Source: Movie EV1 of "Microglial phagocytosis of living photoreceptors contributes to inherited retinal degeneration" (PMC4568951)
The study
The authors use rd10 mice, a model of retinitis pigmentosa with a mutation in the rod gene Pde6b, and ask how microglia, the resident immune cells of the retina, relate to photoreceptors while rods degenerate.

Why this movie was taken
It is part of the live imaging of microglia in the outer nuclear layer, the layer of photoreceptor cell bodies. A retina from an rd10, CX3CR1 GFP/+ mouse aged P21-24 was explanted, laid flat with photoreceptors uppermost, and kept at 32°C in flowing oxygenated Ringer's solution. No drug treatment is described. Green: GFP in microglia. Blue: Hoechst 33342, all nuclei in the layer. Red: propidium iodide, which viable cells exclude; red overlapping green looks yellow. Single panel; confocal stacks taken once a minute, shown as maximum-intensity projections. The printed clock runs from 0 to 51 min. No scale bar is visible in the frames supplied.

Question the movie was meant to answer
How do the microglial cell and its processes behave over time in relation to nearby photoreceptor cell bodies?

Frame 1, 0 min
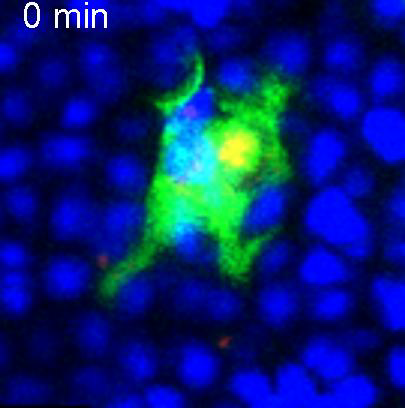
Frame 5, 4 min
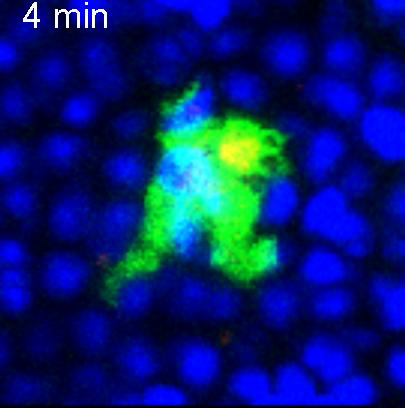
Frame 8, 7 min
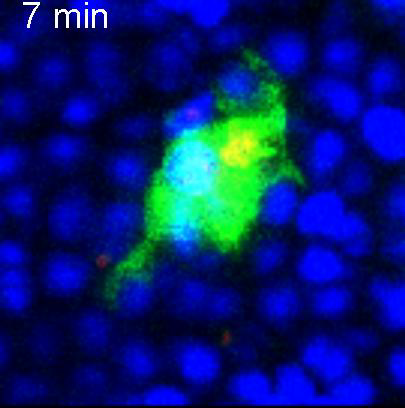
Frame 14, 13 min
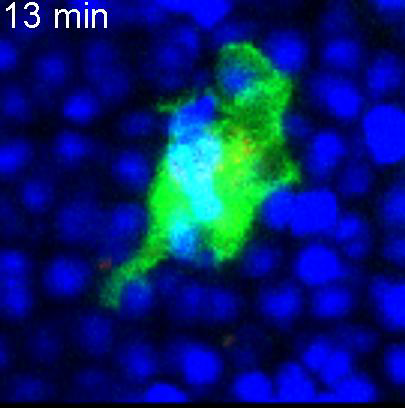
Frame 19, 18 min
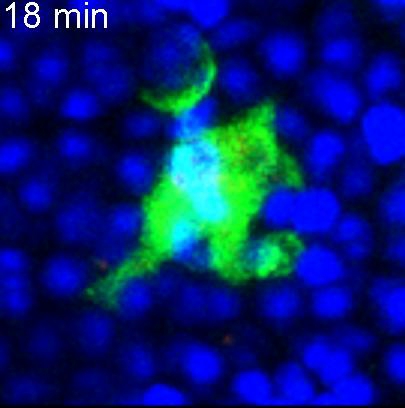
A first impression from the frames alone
Cups take turns: upper and lower arms alternate, then sites A and B hand over to each other. Seen: up to about 17 min the lower arm reaches C at 0, 4, 9-10 and 16-17 min. The upper margin reaches B in the gaps, at 6-8 and 12-13 min. After C is held continuously, B is not fully revisited until 23 min, as the crescent on A goes. When B is dropped at 26 min, A is revisited at once. Contact at 16 min is an exception, when all three sites show some GFP. Inference: the arms may compete for a limited supply of actin, membrane or tension, or an excitable actin state may move around the cell with a spacing of roughly 6 min. Revisit timing would then be set partly by the microglia and not only by eat-me cues on the rods. The number of cycles is small, so chance is possible.

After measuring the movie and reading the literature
Microglial cups overlap; no strict turn-taking
In one filmed retinal immune cell, two of three cups around neighbouring cells tended to grow and shrink oppositely over 30 minutes, but only one of the four visits to the upper cell happened with the other two sites clear, so strict turn-taking is not supported and a weak link between arms remains untested.

The tests that would decide the claim, correlation in many cells with blind sites and a perturbation of tension or Rac, cannot be run on these files; the count that can be made goes against strict turn-taking. Only 1 of 4 visits to B was free of GFP at both other sites; 3 of 4 shared frames with A and 2 of 4 with C.

The first reader's contact times are largely right. In this infiltrating microglial cell, GFP covers B at 0, 6-8, 11-17 and 23-26 min, C briefly at 0-1, 4 and 10-11 min and steadily from 17 min, and A at 0-4, 16-21 and 26-29 min. Drift is negligible.

What survives is a tendency. B and C oppose each other (r=-0.49), also after detrending and differencing, and C shrinks during the last B visit. The three sites together vary less than shuffled ones (ratio 0.51, p=0.025), and the upper-right and lower-right sectors are the most opposed far pair (p=0.03). These favour some coupling. Against it, most B-C p values are about 0.03 before correction for three pairs, overlap tests give 0.13-0.2, boxes were drawn after viewing, and the first 18 min alone give p=0.22 for the sector pair. A-B is not significant, A and C rise together, and there is no 6 min period.

Whole-perimeter compensation is not significant (ratio 0.58-0.70, p 0.10-0.19). A simulated strict token gives 0.03-0.04, which excludes strict alternation but says nothing about power for weak coupling.

Of 3 testable other movies, none clearly repeats it. EV2 arms are out together and weakly positively correlated, and EV6 shows three to four cups at once. EV3 is ambiguous: one opposed pair and a change ratio of 0.56 (p=0.048), in a moving cell.

I favour roughly independent cycles (55%) over weak coupling (40%). Both causes are inferred; actin, tension and rod cues were not imaged, and the claim covers this one cell.

Figure 5A marks A and B contacts at mostly different times, sharing 0 and 16 min, without discussing coupling; the text describes repeated probing and simultaneous interaction. The nearest work I opened shows macrophages suppressing extension opposite an active one and engulfing beads in sequence; zebrafish microglia engulf one neuron at a time. What is left as new is only possible weak opposition between abortive cups in tissue, seen in one cell.

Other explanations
1. Shared limit on actin, membrane or tension (reader): for, B-C opposition, site variance ratio 0.51; against, A-C positive, 1 of 4 exclusive B visits, simultaneous cups in EV2/EV6. Strict global form about 3%; weak form is within the 40%. Mechanism untested.
2. Polarity along the B-C axis: for, the 30/300 degree pair (p 0.02-0.04 with controls); against, 0-17 min minimum-pair p=0.22, and A, also on the upper side, goes with C. About 25%, within the 40%.
3. Rod-driven timing: cues not imaged; cannot be separated from independent cycles.
4. One lamella swivelling between A and B: for, adjacent bases and A starting at 16 and 26 min as B fades; against, both present in 3 of 4 B visits. About 10%, for A-B only.
5. Artefact or geometry: local blue shift <=0.3 px in the large boxes; no identical frames. Against dismissing it: the body creeps downward, tracking C (r=0.84, but B only -0.22); 19-29% of body green pixels are clipped; the single B-nucleus box gave shifts up to 4 px, judged unreliable; z-excursions cannot be excluded. About 5%.

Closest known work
Nearest: PMC13117700 (opened, passages): cultured macrophages suppress extension opposite an active phagocytic extension and then reverse; beads are engulfed one at a time (53 adjacent events, 11 cells; mean start difference 3.7 min). Same: opposite-side exclusion and switching in minutes. Differs: IgG targets, completed engulfment. Left as new: possible weak opposition of abortive cups in a microglial cell in tissue, seen in 1 cell.
PMC9674339 (opened, passages): zebrafish microglia engulf one apoptotic neuron at a time, limited by the centrosome, which does not move to aborted attempts. Differs: dying targets, completed engulfment.
PMC4900667 (opened, passages): membrane tension lets neutrophil fronts compete; no cups.
PMC4958518 (opened, passages): same rd10 live imaging, repeated contacts; no alternation in the passages read.
PMC4568951 (source, opened): repeated probing by this cell; no coupling test found.

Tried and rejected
Run: drift, repeats, local registration; site correlations with circular and phase nulls (15); variance ratio and synthetic control (21, 27); overlap counts (27); core removal, centroid tracking, detrending, differencing, autocorrelation (33); EV2, EV3, EV6 sectors. Rejected: fixed cup budget (cup sum 419-4,979 px); 6 min clock; strict token. The negative mean sector correlation is partly body movement: in EV3 it goes from -0.10 (p=0.007) to +0.02 after correction, but in the main movie it does not vanish. Cannot be run: blind site choice, many cells, z-stacks, actin/Rac or tension. Limits: boxes drawn after viewing (favours the claim); EV2 "midleft" box may include another cell's process.

